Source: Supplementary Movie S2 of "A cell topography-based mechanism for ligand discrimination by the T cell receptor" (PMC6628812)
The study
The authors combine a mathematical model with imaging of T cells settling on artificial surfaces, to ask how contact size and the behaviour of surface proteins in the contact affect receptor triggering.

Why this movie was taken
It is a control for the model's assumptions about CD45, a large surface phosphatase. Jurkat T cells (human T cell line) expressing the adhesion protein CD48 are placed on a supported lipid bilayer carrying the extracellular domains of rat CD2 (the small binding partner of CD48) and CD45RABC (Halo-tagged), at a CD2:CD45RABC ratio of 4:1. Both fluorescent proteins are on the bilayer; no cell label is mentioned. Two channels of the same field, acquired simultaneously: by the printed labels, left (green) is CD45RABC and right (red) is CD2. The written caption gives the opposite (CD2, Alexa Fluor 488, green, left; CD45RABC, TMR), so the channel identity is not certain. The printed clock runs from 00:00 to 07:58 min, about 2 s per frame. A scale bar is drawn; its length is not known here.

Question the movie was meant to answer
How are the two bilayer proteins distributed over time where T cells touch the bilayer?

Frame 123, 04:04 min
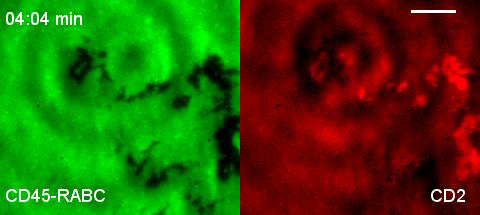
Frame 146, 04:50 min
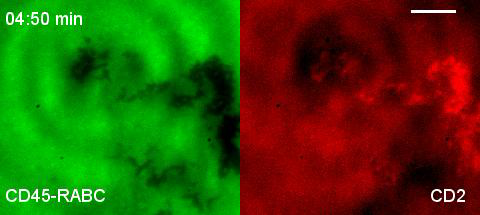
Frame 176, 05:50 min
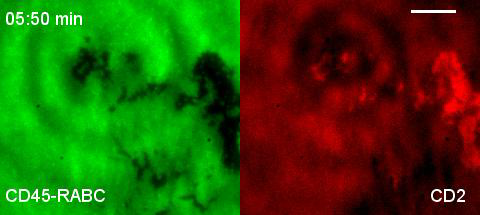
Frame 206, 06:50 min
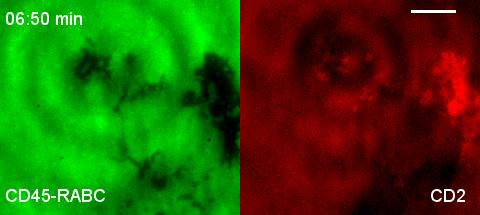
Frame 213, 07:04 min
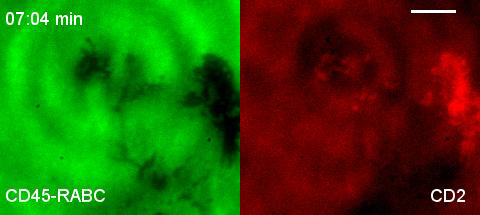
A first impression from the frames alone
CD45RABC stays excluded where CD2 has been lost or never gathered. Frames: the streak's outer end first carries CD2 spots, then loses them by about 06:10, yet its CD45RABC gap remains. In sharp frames such as 07:06 CD2 there looks dim, even darker than nearby bilayer. The lower contact's arms also have crisp CD45RABC gaps with CD2 that is not enriched or is reduced. Known: CD2-CD48 binding should trap CD2 where it holds the gap narrow. Inference: the membrane may stay pressed close by cell force or another adhesion after bonds go, shutting out CD45RABC without the intended ligand pair. Alternatively the cell may strip or take up bilayer protein, leaving both depleted. Each would mean exclusion is not simply proportional to bound CD2. Low CD2 illumination in the lower region is a competing explanation, weaker for the streak because CD2 was bright there earlier.

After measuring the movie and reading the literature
CD45 gaps without extra CD2, rarely after loss
In one movie of T cells on an artificial membrane, about half of the sampled spots that shut out CD45 never gathered extra CD2, but only the outer end of one streak lost its extra CD2 and went on shutting out CD45, and there less strongly.

What cannot be tested comes first: there is no lipid dye, height image, inert bilayer protein or second movie, so what holds the gaps is unknown.

T cells here normally gather CD2 and shut out the taller CD45RABC. The right contact does so: late in the movie CD2 is about 1.9 and CD45RABC about 0.1 of start, and all 75 of its CD2-enriched spots kept CD2.

The first reader made two claims. The first, gaps where CD2 never gathered, holds well as a description. With fixed rules, 90 of 184 gap spots were never CD2-enriched, including 20 of 20 in the lower contact. Reduced CD2 there is smaller than it looks. Against adjacent bilayer, CD2 is about 0.77 and CD45RABC about 0.53 (medians), because the whole region is CD2-dim, and a patch outside the gap is darker still. The gap is nevertheless below moved-mask controls in 7 of 7 windows. About 0.75 is the published level for unbound protein in CD2-CD48 contacts, so unbound CD2 in a close contact may be enough.

The second claim, gaps that outlive lost CD2, is rare. Of 94 once-enriched spots, 87 kept CD2, 3 lost both and 4 lost CD2 with the gap kept; two of these four regained it. The remaining 2 of 94 are neighbours in the streak, so this is one event in one structure. One of them only matches its surroundings at the end. Hand-placed spots show the course: the outer goes from 1.40 to 0.69 in about 20 s near 06:10; the inner falls, recovers to 1.10, and falls again. The outer gap weakens as CD2 leaves, and the last-window fit lies within noise. Exclusion therefore does follow CD2 in part.

Close membranes with little bound CD2 is the best reading, at about 55%. Uneven illumination is the main rival, at about 25%. Stripping is less likely: CD45RABC falls more than CD2, and CD2 can return, but it is not excluded.

The source paper describes CD2 accumulation and CD45RABC exclusion together and does not discuss these exceptions. The nearest work already shows weaker exclusion without CD58, and CD48+ Jurkat cells stick to ligand-free nickel bilayers. What is left as new is one streak whose CD2 faded while a weaker gap stayed. Its cause is untested, and nothing wider than this one field is claimed.

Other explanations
1) CD2 illumination or fringe change, about 25%: for, CD2-dark patch outside the gap, adjacent non-gap only 0.64-0.77 in the lower region, dark fringes before contact, last-window fits inside the null. Against: gap below the moved-mask limit in 7 of 7 windows; outer streak spot falls in 20 s while its ring stays 0.89-0.95.
2) Stripping, uptake or bilayer damage, about 15%: for, both proteins reduced and a modest positive correlation in the lower contact. Against: CD45RABC falls more than CD2 there, and the inner streak spot regains CD2, unlike a bare hole. A lipid dye is needed.
3) Bleaching, misregistration or movement, display scaling, about 5% together: against, abrupt loss, stable right contact, result kept after registration. Small movements of CD2 spots along the streak are not fully excluded.

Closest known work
Nearest: PMC10036606 (opened, passages). CD43/CD45RABC bilayer holes form at T cell contacts even without CD58, with weaker exclusion (32% against 41%), and with CD2-knockout cells. Same: exclusion without the CD2 ligand pair, and deeper with it. Differs: pair removed from the whole system, not faded within a contact.
PMC8633712 (opened, passages): non-binding protein in CD2-CD48 contacts about 75% of outside; matches the lower contact's median 0.77 relative to adjacent bilayer.
PMC7859345 (opened, passages): CD48+ Jurkat cells bind ligand-free Ni-lipid bilayers; no bilayer CD45RABC.
PMC8488633 (opened, passages): CD58-rich areas taken as synonymous with close contacts.
PMC5821895, PMC5900011, PMC8587899: search results only, not opened.
LEFT AS NEW: CD2 fading inside one structure while a weakened gap remains.

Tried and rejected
Broad-mask fit for the streak was weak (CD2 -0.13 to +0.22). Late streak-wide correlation inconclusive. Inner streak end keeps CD2, +0.14 to +0.32 late. Lower-contact offset search gave no sharp positive alignment. Left contact: 2 losses with gap kept, both regained. Right contact: 75 of 75 enriched spots kept CD2, against any general loss. My first report leaned on hand-chosen streak spots; the blind count narrowed the claim and lowered its probability.

